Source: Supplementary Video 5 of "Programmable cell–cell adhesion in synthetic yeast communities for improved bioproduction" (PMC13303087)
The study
The authors build a toolkit for cell-cell adhesion and cross-feeding in budding yeast (Saccharomyces cerevisiae). The base strain, 007Δ, lacks seven native flocculation and agglutination genes (FLO1, FLO5, FLO10, FLO11, AGA1, AGA2, SAG1). Pairs of auxotrophic strains made from it are designed to exchange metabolites.

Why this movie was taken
It is the coculture without an added adhesion gene, for comparison with the same pair carrying FLO1 (Video 6). Green cells (Cell 1) are 007Δ met14Δ sfGFP, methionine auxotrophs; red cells (Cell 2) are 007Δ trp4Δ mRuby2, tryptophan auxotrophs. Colours identify the strain. Single panel with overlaid green and red labels. Cells were mixed in equal volumes in synthetic minimal medium for 1 h, placed in a dish under a coverslip and imaged by confocal microscope, 20x objective, at 30 °C. The caption says 36 h; the methods give one image every 30 min. No clock or scale bar is visible in the frames supplied, so the exact time of each video frame is unsure.

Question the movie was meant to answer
How do the number and arrangement of the two cell types behave over time in this coculture?

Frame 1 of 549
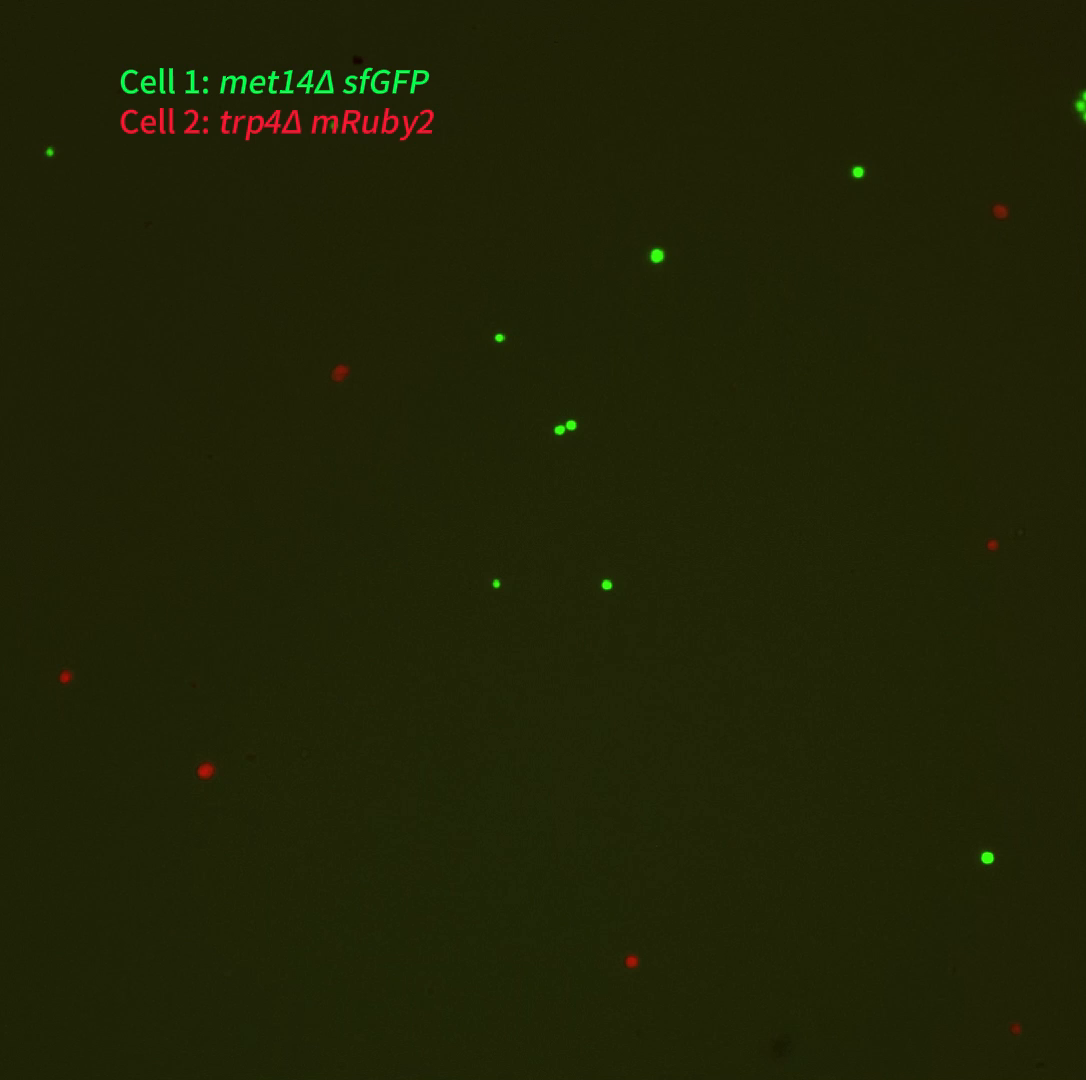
This community pairs two budding yeast strains that each lack something the other can make. The met14Δ cells, marked by sfGFP, have no APS kinase, so they cannot assimilate sulfate into methionine. The trp4Δ cells, marked by mRuby2, lack anthranilate phosphoribosyltransferase and cannot make tryptophan. In minimal medium without either amino acid, sustained growth should require tryptophan, methionine or usable intermediates to leak from one strain, cross the liquid and be imported by the other. A lone producer's output is diluted with distance, so partner spacing should matter. With the major flocculins and agglutinins deleted and no FLO1 added, cells have no strong means of holding a partner. The experiment asks whether they multiply anyway, and whether the strains stay apart or mix.

At the start the community is sparse and unassociated. About ten met14Δ cells or small groups and seven trp4Δ cells lie mostly alone, many cell diameters from the other strain, with no mixed contacts. One met14Δ doublet and a group at the field edge are single-strain; they are probably mother–daughter sets, though chance settling is possible. One frame cannot show whether any cell is growing; stored amino acids could still support a division or two.

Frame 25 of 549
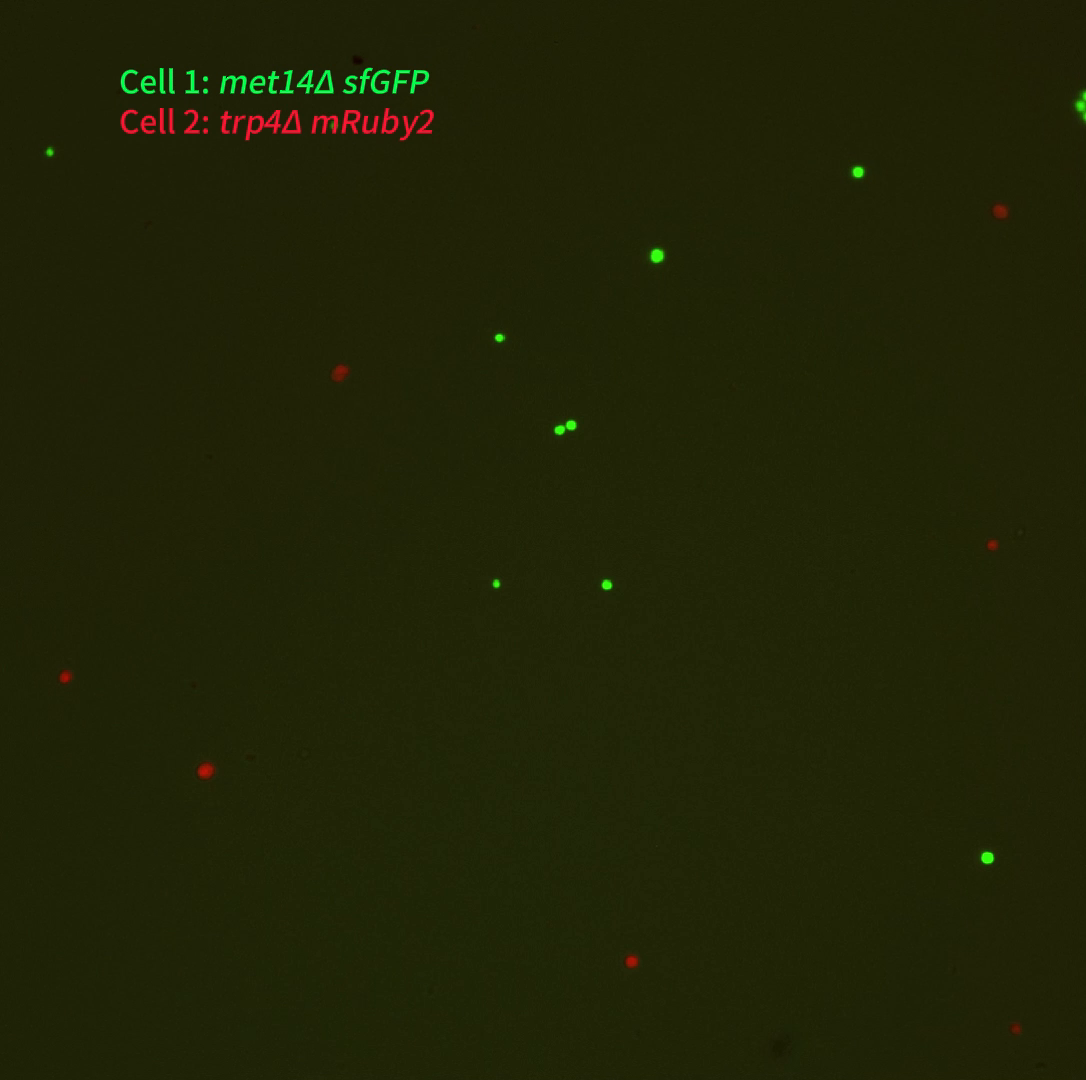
Neither strain has visibly grown or moved. Every met14Δ and trp4Δ cell keeps its place, the met14Δ doublet stays a doublet, and no new bud or mixed contact can be made out. If the video runs evenly over 36 h, this is only about 1.6 h, less than a typical doubling in minimal medium, and the video may repeat images. The lack of division therefore cannot yet separate amino acid starvation from ordinary lag, and very small buds could be missed at this magnification.

The stillness does suggest that the cells have settled under the coverslip. Yeast cannot swim, so settled cells do not go looking for partners. For now, any exchange has to cross the gaps by diffusion through the liquid, and neighbours will probably come together mainly where growing cells push outward or the liquid is disturbed.

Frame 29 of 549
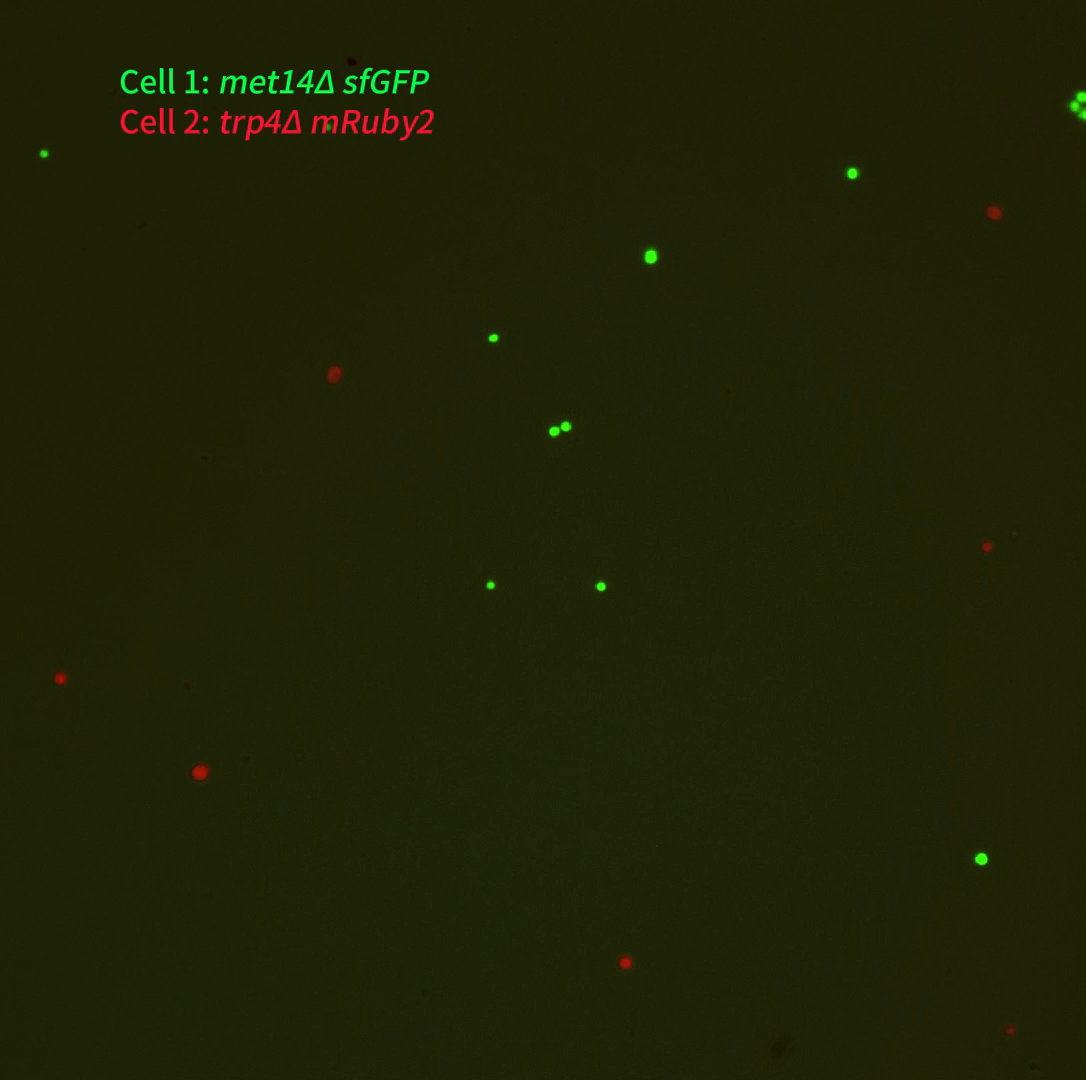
Neither strain has clearly divided, and the community is still made up of separate cells that must exchange metabolites through the liquid. The met14Δ and trp4Δ cells shift together by about half a cell width, keeping their spacing, so the stage or dish moved rather than the cells. Their fixed spacing supports the view that they have settled. The shift brings the edge group further into view, showing at least three touching met14Δ cells, but that is not evidence of new growth.

A few cells change outline slightly. The largest isolated met14Δ cell goes from round to a little oblong, and a two-lobed trp4Δ cell turns a little. The oblong cell could be starting a bud, but it could equally have rolled or changed focus; a lobe that keeps enlarging would decide it. The interval probably spans a single 30-minute imaging step, too short to tell slow growth from arrest.

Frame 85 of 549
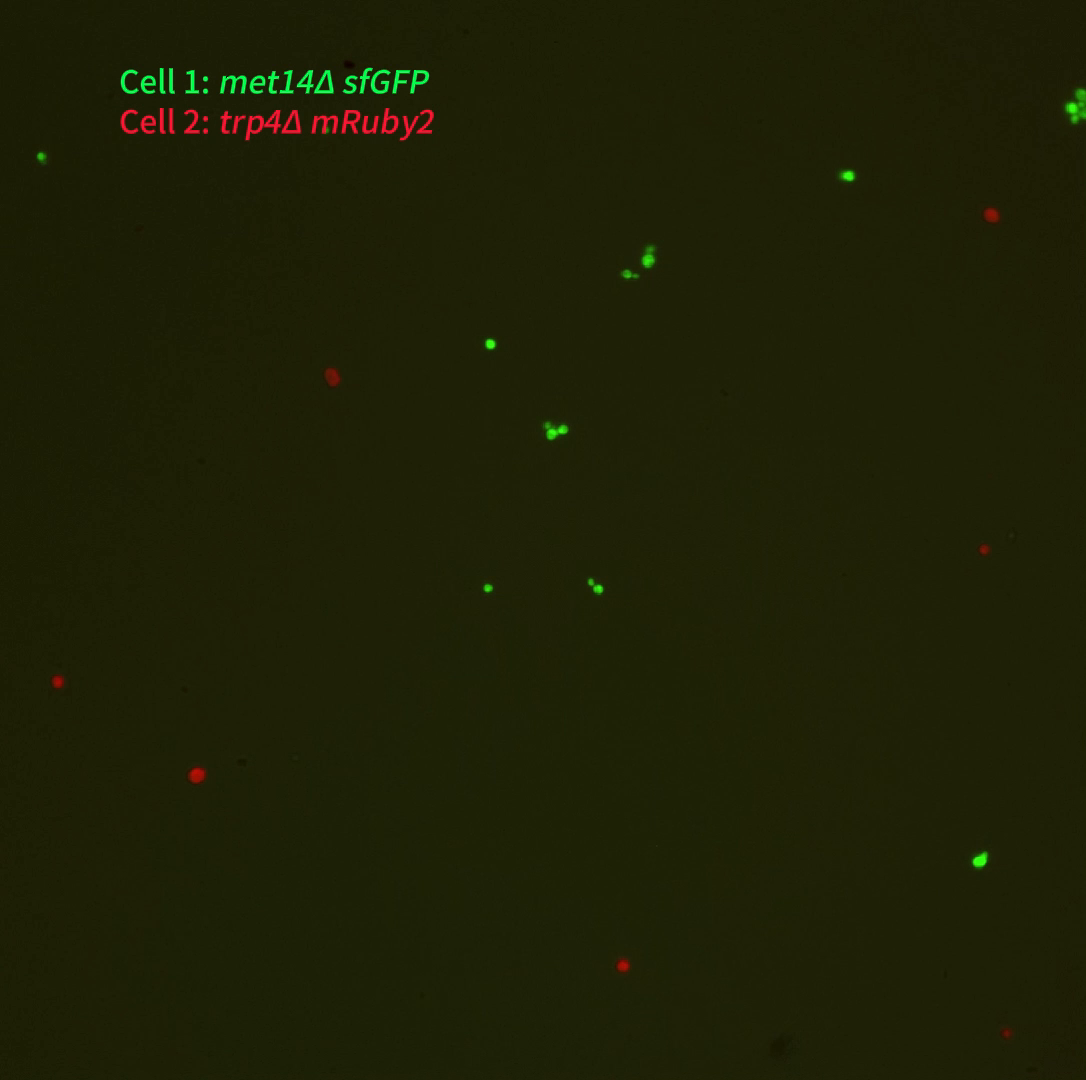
The met14Δ strain has begun to divide, while the trp4Δ strain has not clearly done so. The first clear buds come about 3–4 h into the movie. A met14Δ single on the far side of the field buds and its bud enlarges, and the oblong met14Δ cell develops a persistent lobe, favouring budding over a mere roll. The met14Δ doublet then gains a third cell, another nearby single puts out a bud, and the edge group gains cells. A separate budded met14Δ cell later appears abruptly beside the oblong one. It probably slid off a stack or came loose after division, since the bright parent body dims at the same moment, though drifting in is possible.

If time runs evenly, this spans about 3.7 h, enough for one or two slow cycles. Internal sulfur reserves such as methionine and glutathione probably fund these divisions: in other work, met14Δ cells given only sulfate manage some residual growth and then stop (PMC10729969). Diffusible sulfide could also contribute, since the same study found that met14Δ cells grow on hydrogen sulfide gas released by another yeast strain. Other met14Δ singles remain unbudded, so reserves or cell-cycle stage may differ; one of them enlarges a little without budding. Clusters are still single-strain, as expected when newborn cells stay beside their mothers.

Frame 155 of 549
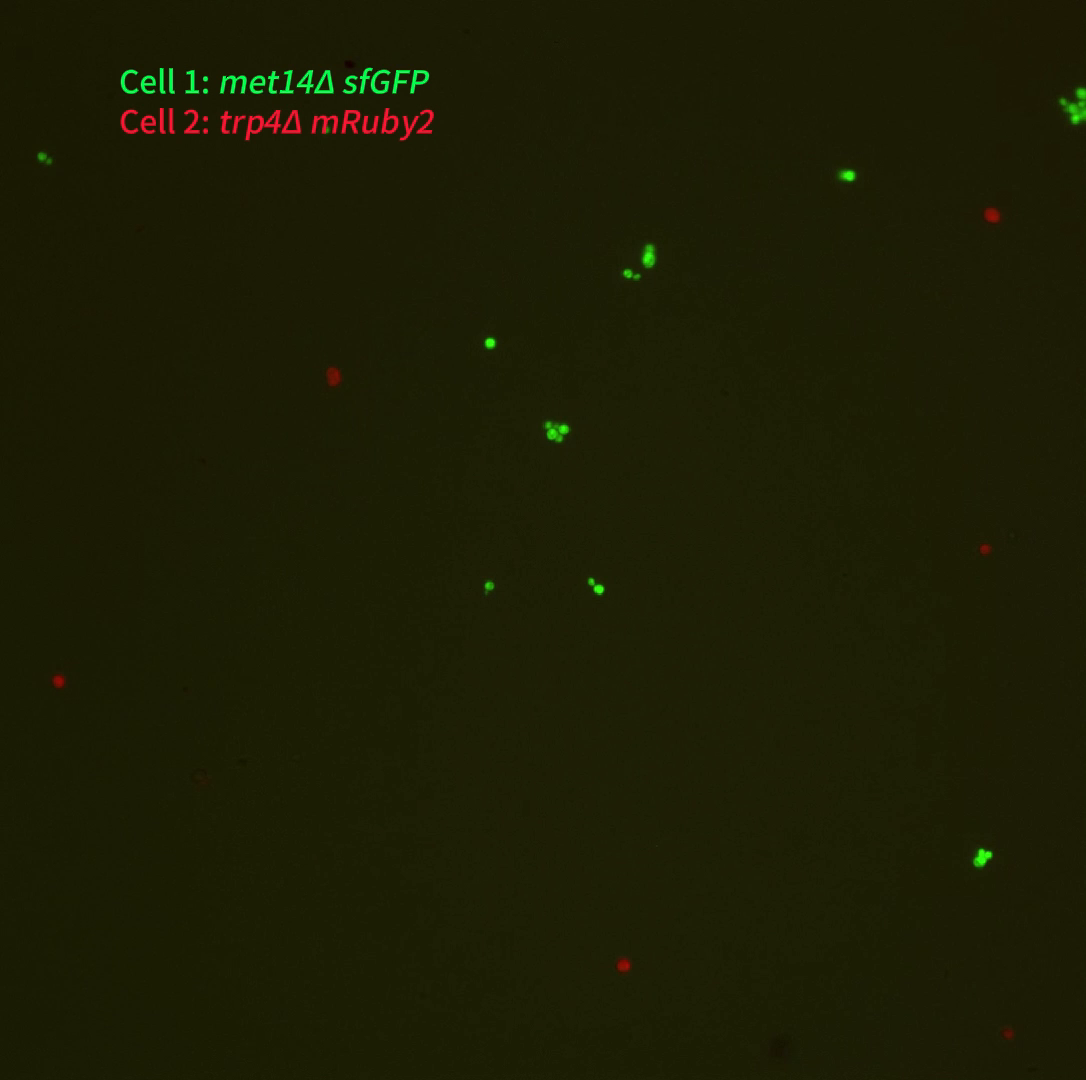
The met14Δ strain keeps dividing, but slowly and unevenly, while the trp4Δ strain has lost a cell and still shows no clear division. The original met14Δ doublet, already three cells, reaches about five midway through the interval and then stalls. The oblong met14Δ cell becomes a small cluster and the edge group gains cells. One single near the field's margin puts out a bud early in the interval, and another does so only at its end. Another single stays unbudded, and one budded pair barely changes in roughly 4.6 h. Early gains followed by stalling would fit shrinking sulfur reserves, but do not exclude a little cross-feeding.

One isolated trp4Δ cell abruptly loses about two-thirds of its mRuby2 signal at roughly 6 h and almost all the rest within about an hour, leaving a barely visible remnant in the same place. Its neighbours stay about as bright, which argues against general bleaching. The cell probably died and leaked its cytosol through a ruptured membrane, though a local focus change is possible. Its released metabolites would be quickly diluted. The strains remain unmixed.

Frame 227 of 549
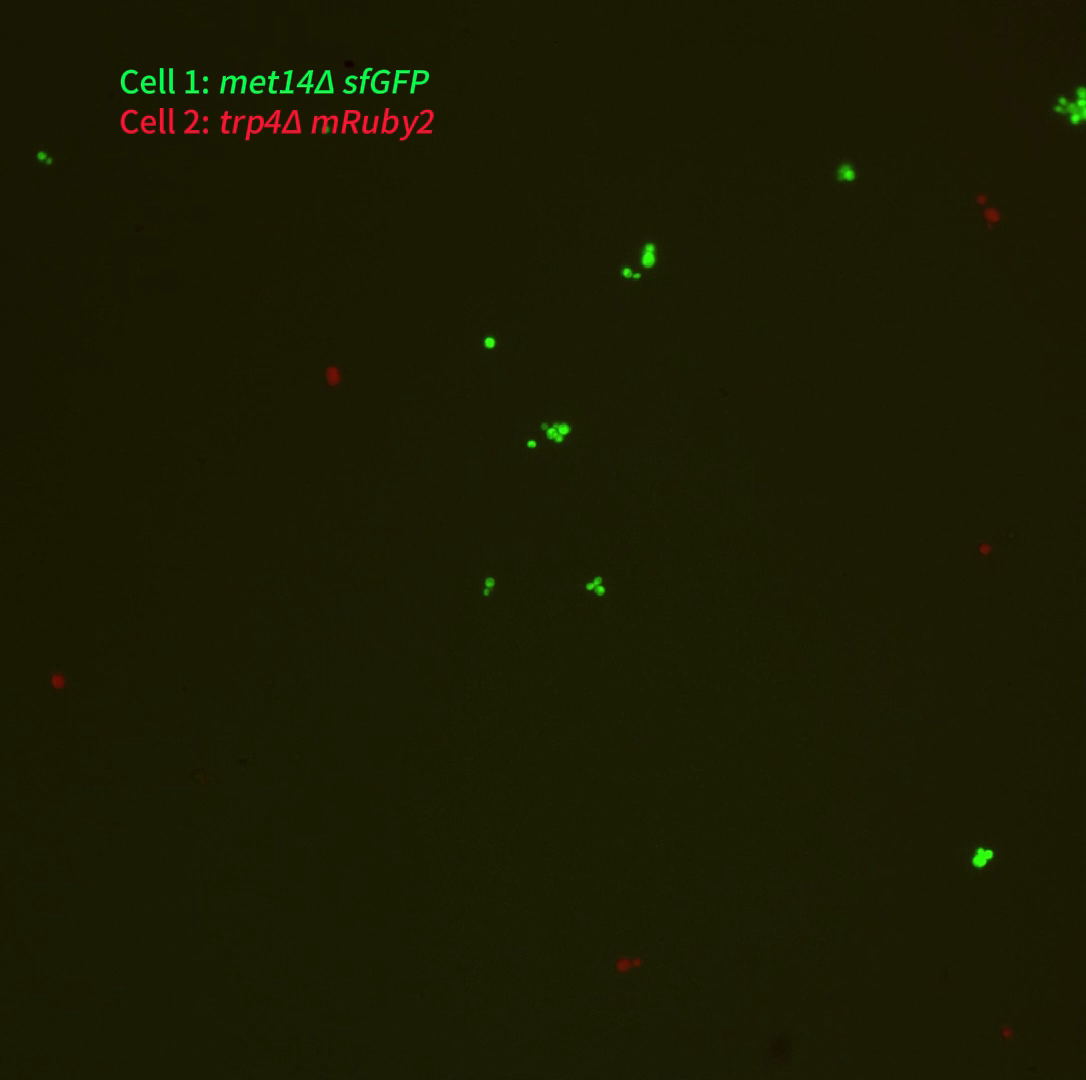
The trp4Δ strain now divides for the first time in view, after a lag of nearly 12 h if time runs evenly. The trp4Δ cell nearest the edge group pushes out a bud that enlarges quickly and then barely changes. A second trp4Δ cell, far from any met14Δ cell, buds later; the other four visible ones do not. Amino acids cross gaps this size in seconds to minutes, so the lag probably reflects scarcity and dilution rather than travel time. Leaked tryptophan or its intermediates could have started these buds, but so could tryptophan recycled from the cells' own proteins, and budding far from a partner does not decide between them.

The met14Δ strain still adds only a few cells. One budded pair becomes three, another bud enlarges, and the edge group grows, while one single stays unbudded. A cell appears suddenly beside the original doublet's cluster; it probably came loose from it, as weakly held daughters would, though it may have drifted in. No mixed contacts form.

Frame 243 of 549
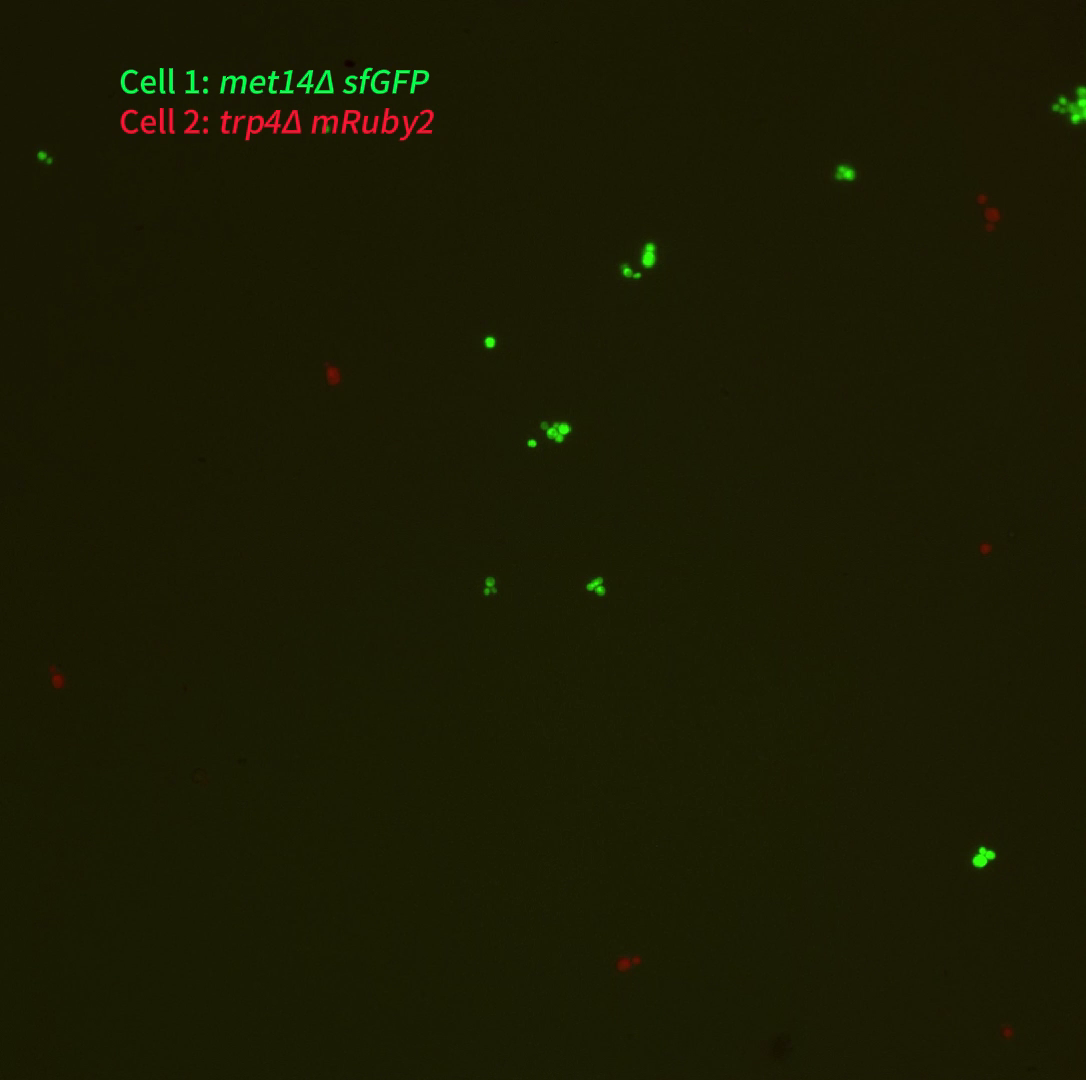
The trp4Δ strain is moving past its first divisions, which suggests that some usable tryptophan is available. The trp4Δ cell nearest the edge group starts a second bud on the side away from its first, and this bud enlarges. A yeast mother normally finishes one division before budding again, so the first bud, which had stopped enlarging, has probably become a separate daughter still resting beside her. A third trp4Δ cell, on the opposite side of the field and far from any met14Δ cell, now shows a small, dim bud. Budding in widely separated cells fits a dilute supply shared through the liquid, but recycling of internal protein could still pay for one or two daughters.

The met14Δ strain also adds little: one budded pair gains a third cell, while the unbudded single remains unchanged. This is only about an hour if time runs evenly, so stalled cells need not be arrested. New cells stay beside their own mothers, and the strains remain unmixed.

